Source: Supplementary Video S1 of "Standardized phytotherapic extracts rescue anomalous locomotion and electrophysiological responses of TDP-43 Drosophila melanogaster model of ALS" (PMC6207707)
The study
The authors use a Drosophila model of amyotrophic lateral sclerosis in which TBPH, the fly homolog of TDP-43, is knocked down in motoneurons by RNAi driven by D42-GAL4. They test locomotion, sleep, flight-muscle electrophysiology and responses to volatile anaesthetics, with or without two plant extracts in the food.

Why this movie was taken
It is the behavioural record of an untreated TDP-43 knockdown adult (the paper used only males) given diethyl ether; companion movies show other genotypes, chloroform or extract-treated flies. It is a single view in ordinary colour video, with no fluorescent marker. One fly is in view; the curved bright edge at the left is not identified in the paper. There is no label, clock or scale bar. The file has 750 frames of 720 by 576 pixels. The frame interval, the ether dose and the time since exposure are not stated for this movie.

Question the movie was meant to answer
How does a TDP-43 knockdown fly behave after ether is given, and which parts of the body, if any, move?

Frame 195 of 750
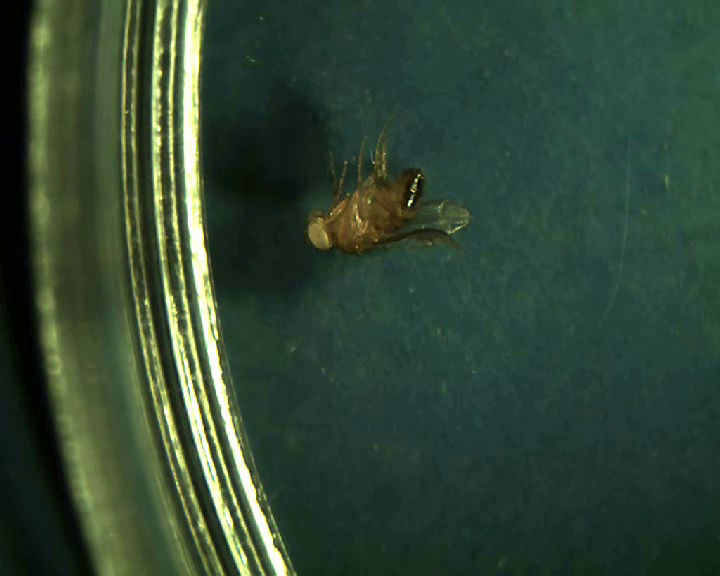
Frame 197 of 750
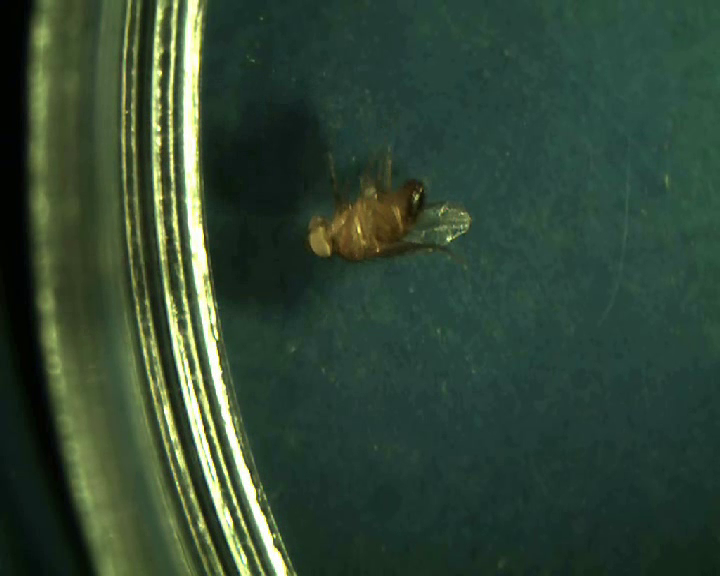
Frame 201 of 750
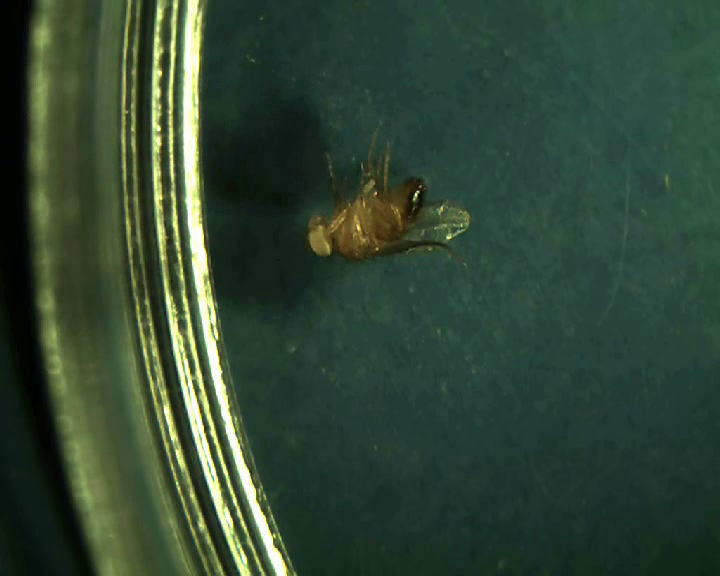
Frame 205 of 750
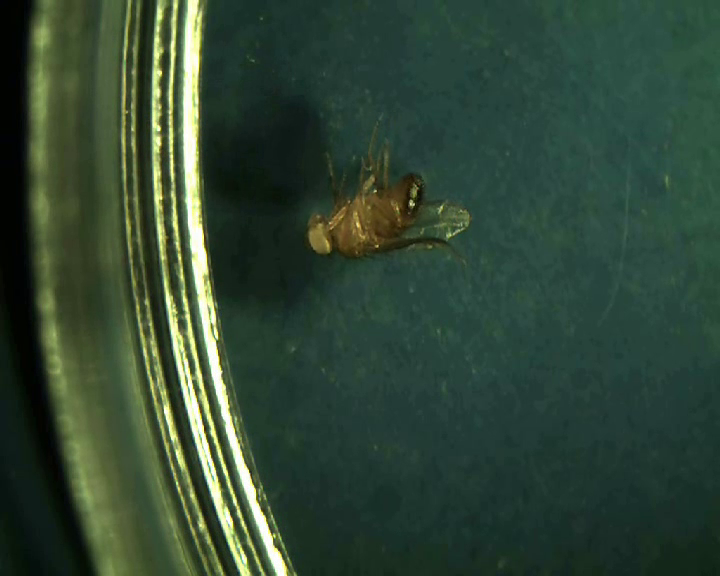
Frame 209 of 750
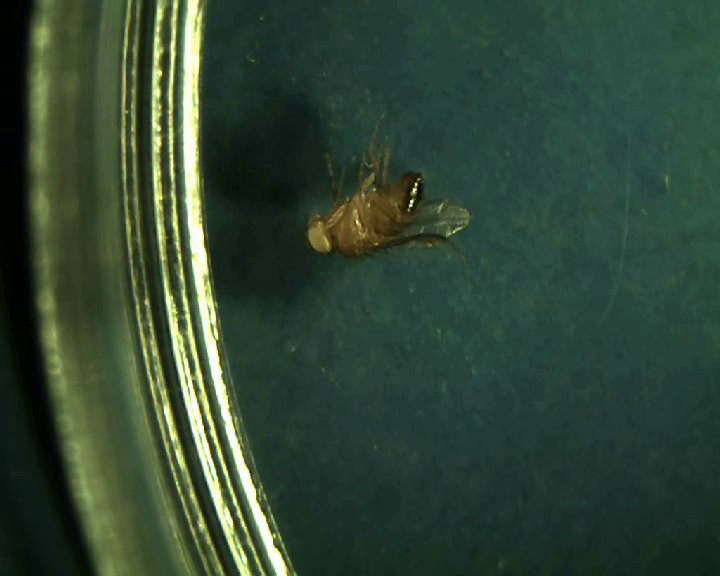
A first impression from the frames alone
Both body jerks involve the middle and hind legs and leave the foremost foreleg extended, which suggests a jump-like or mid/hind-leg module separate from the foreleg flicks. Seen: at frame 197 and again at 457-461 the body shifts in the same direction with the abdomen leading. The middle and hind legs blur or shorten, while the foremost foreleg stays straight. At 427 and 531-533 a foreleg swings far and the body hardly moves. The two event classes overlap little. Established: in flies, the middle-leg jump muscle gives a fast, powerful thrust and can be driven through the giant fibre pathway. Inference: the jerks may be jump-muscle or synchronous mid/hind-leg discharges that escape ether, and the foreleg flicks may be a separate prothoracic output. Only two jerks were recorded, and blur could hide foreleg motion. Mechanics could also contribute, because stronger legs or legs in contact with the floor would move the body more.

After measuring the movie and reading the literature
Etherised fly's body jerks: leg origin unproven
One ether-treated fly lying on its side gave two large body jerks, both with a change in a leg of the middle/hind group, but the forelegs were not shown to be spared and the video cannot show which muscle or nerve pathway is responsible.

The tests this idea most needs, high-speed two-view video, muscle recording and silencing, cannot be made from this movie. The cause is therefore untested, and everything below concerns one fly.

The fly lies on its side with its legs free in view. Twice its whole body shifts in the same image direction: 11 pixels at the thorax at frame 197 and 4.6 pixels at 459-463, while the dish rim stays still. Onset is quick and return slow, with half-recovery in 8-12 file frames. The jerks are real. Three smaller ones, at 183, 295 and 335, make five.

The account of which legs take part is only partly right. In both large jerks a leg of the middle/hind group changes: it is replaced by a folded segment in the first and blurs in the second. The foremost foreleg stays straight in both. But in the first the other foreleg fades and lies lower, then recovers, and in both a posterior leg stays straight and sharp. The division is not cleanly between forelegs and the other four.

Some numbers favour the first reader. Mid/hind activity is high in four of five jerks, foreleg activity in only two, and only two of 38 foreleg steps coincide with a jerk step. Others do not: foreleg activity at jerks is still above chance, and both regions change together at 335. The score is carried along by body motion and missed the obvious foreleg swing at 427, so it settles neither side. Four large foreleg frames at 531-543 leave the body still, which mechanics alone would predict for legs waving in air.

The jump-muscle idea has little support: the visible leg seems to fold, a posterior leg does not respond, the second jerk has an intermediate position and recovery is slow. Foreshortening and the unknown frame interval leave it open. Wing movement in both jerks, with raised flight-muscle spiking in the paper's Fig. 4, makes a flight-muscle part possible. I favour variable twitches that rock the body, at about even odds.

None of five other movies shows a matching jerk, but only S2 and S3 gave usable tracking, and poses differ.

The source paper already reports leg paralysis with shaker-like movement in knockdown flies under ether, without leg-by-leg analysis. The searches found no such analysis either. What remains new is a finer description of one fly.

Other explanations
1. Separate foreleg and mid/hind motor outputs without the giant fibre (about 22%). For: 4 of 4 large foreleg swings at 531-543 without a jerk; foreleg score high in only 2 of 5 jerks; correlation outside jerks 0.12. Against: second foreleg changes in jerk 1; both regions change at 335; independent single-leg twitches predict the same low correlation.
2. Wing or flight-muscle contraction pushing on the floor (about 15%). For: wing moves 6 and 3 px (2 of 2); the paper's raised flight-muscle spiking under ether (Fig. 4B). Against: wing motion may be passive.
3. Jump muscle / giant-fibre discharge (about 8%). For: fast onset, mid/hind-group leg change in 2 of 2. Against: the visible leg seems to fold (1 of 1 resolvable), one posterior leg stays straight (2 of 2), jerk 2 passes through an intermediate position that neighbour mixing fits poorly (r2 about 0.3), slow return. Foreshortening and unknown frame interval keep it open.
4. Camera or dish disturbance (about 1%). Against: rim and background still.
Remainder (about 4%): something else.

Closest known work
Nearest: PMC6207707 (source, opened): same movie; reports shaker-like leg movement and raised flight-muscle spiking; does not describe separate jerks or which legs move. What is left as new is only a finer description of one fly.
PMC2762903 (opened, keyword passages): electrophysiological seizure assay in waxed, immobilised flies; no free leg movement.
PMC5818553 (opened, keyword passages): Sh and eag effects differ between larval motor terminal types; larvae, no anaesthetic.
PMC3385613 (not opened, search abstract only): xenon requirement of short-sleeping Shaker flies; no leg analysis in the abstract shown.
Ether-induced leg shaking of Shaker, Hyperkinetic and eag flies is established knowledge; the original papers were recalled, not found by checks.

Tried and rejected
Camera or dish motion: rejected by rim and background. Simple frame blending for 459: poor fit. Abdomen-tip tracking: failed at 197; highlight and dark-area centroids disagree, not used. Leg-region percentile and circular-shift tests: above chance for both regions, but confounded by carried motion, and the foreleg score missed the 425-427 swing, so used neither as proof of foreleg involvement nor of sparing. S5 body, S6 late and S4 early/late tracking discarded.

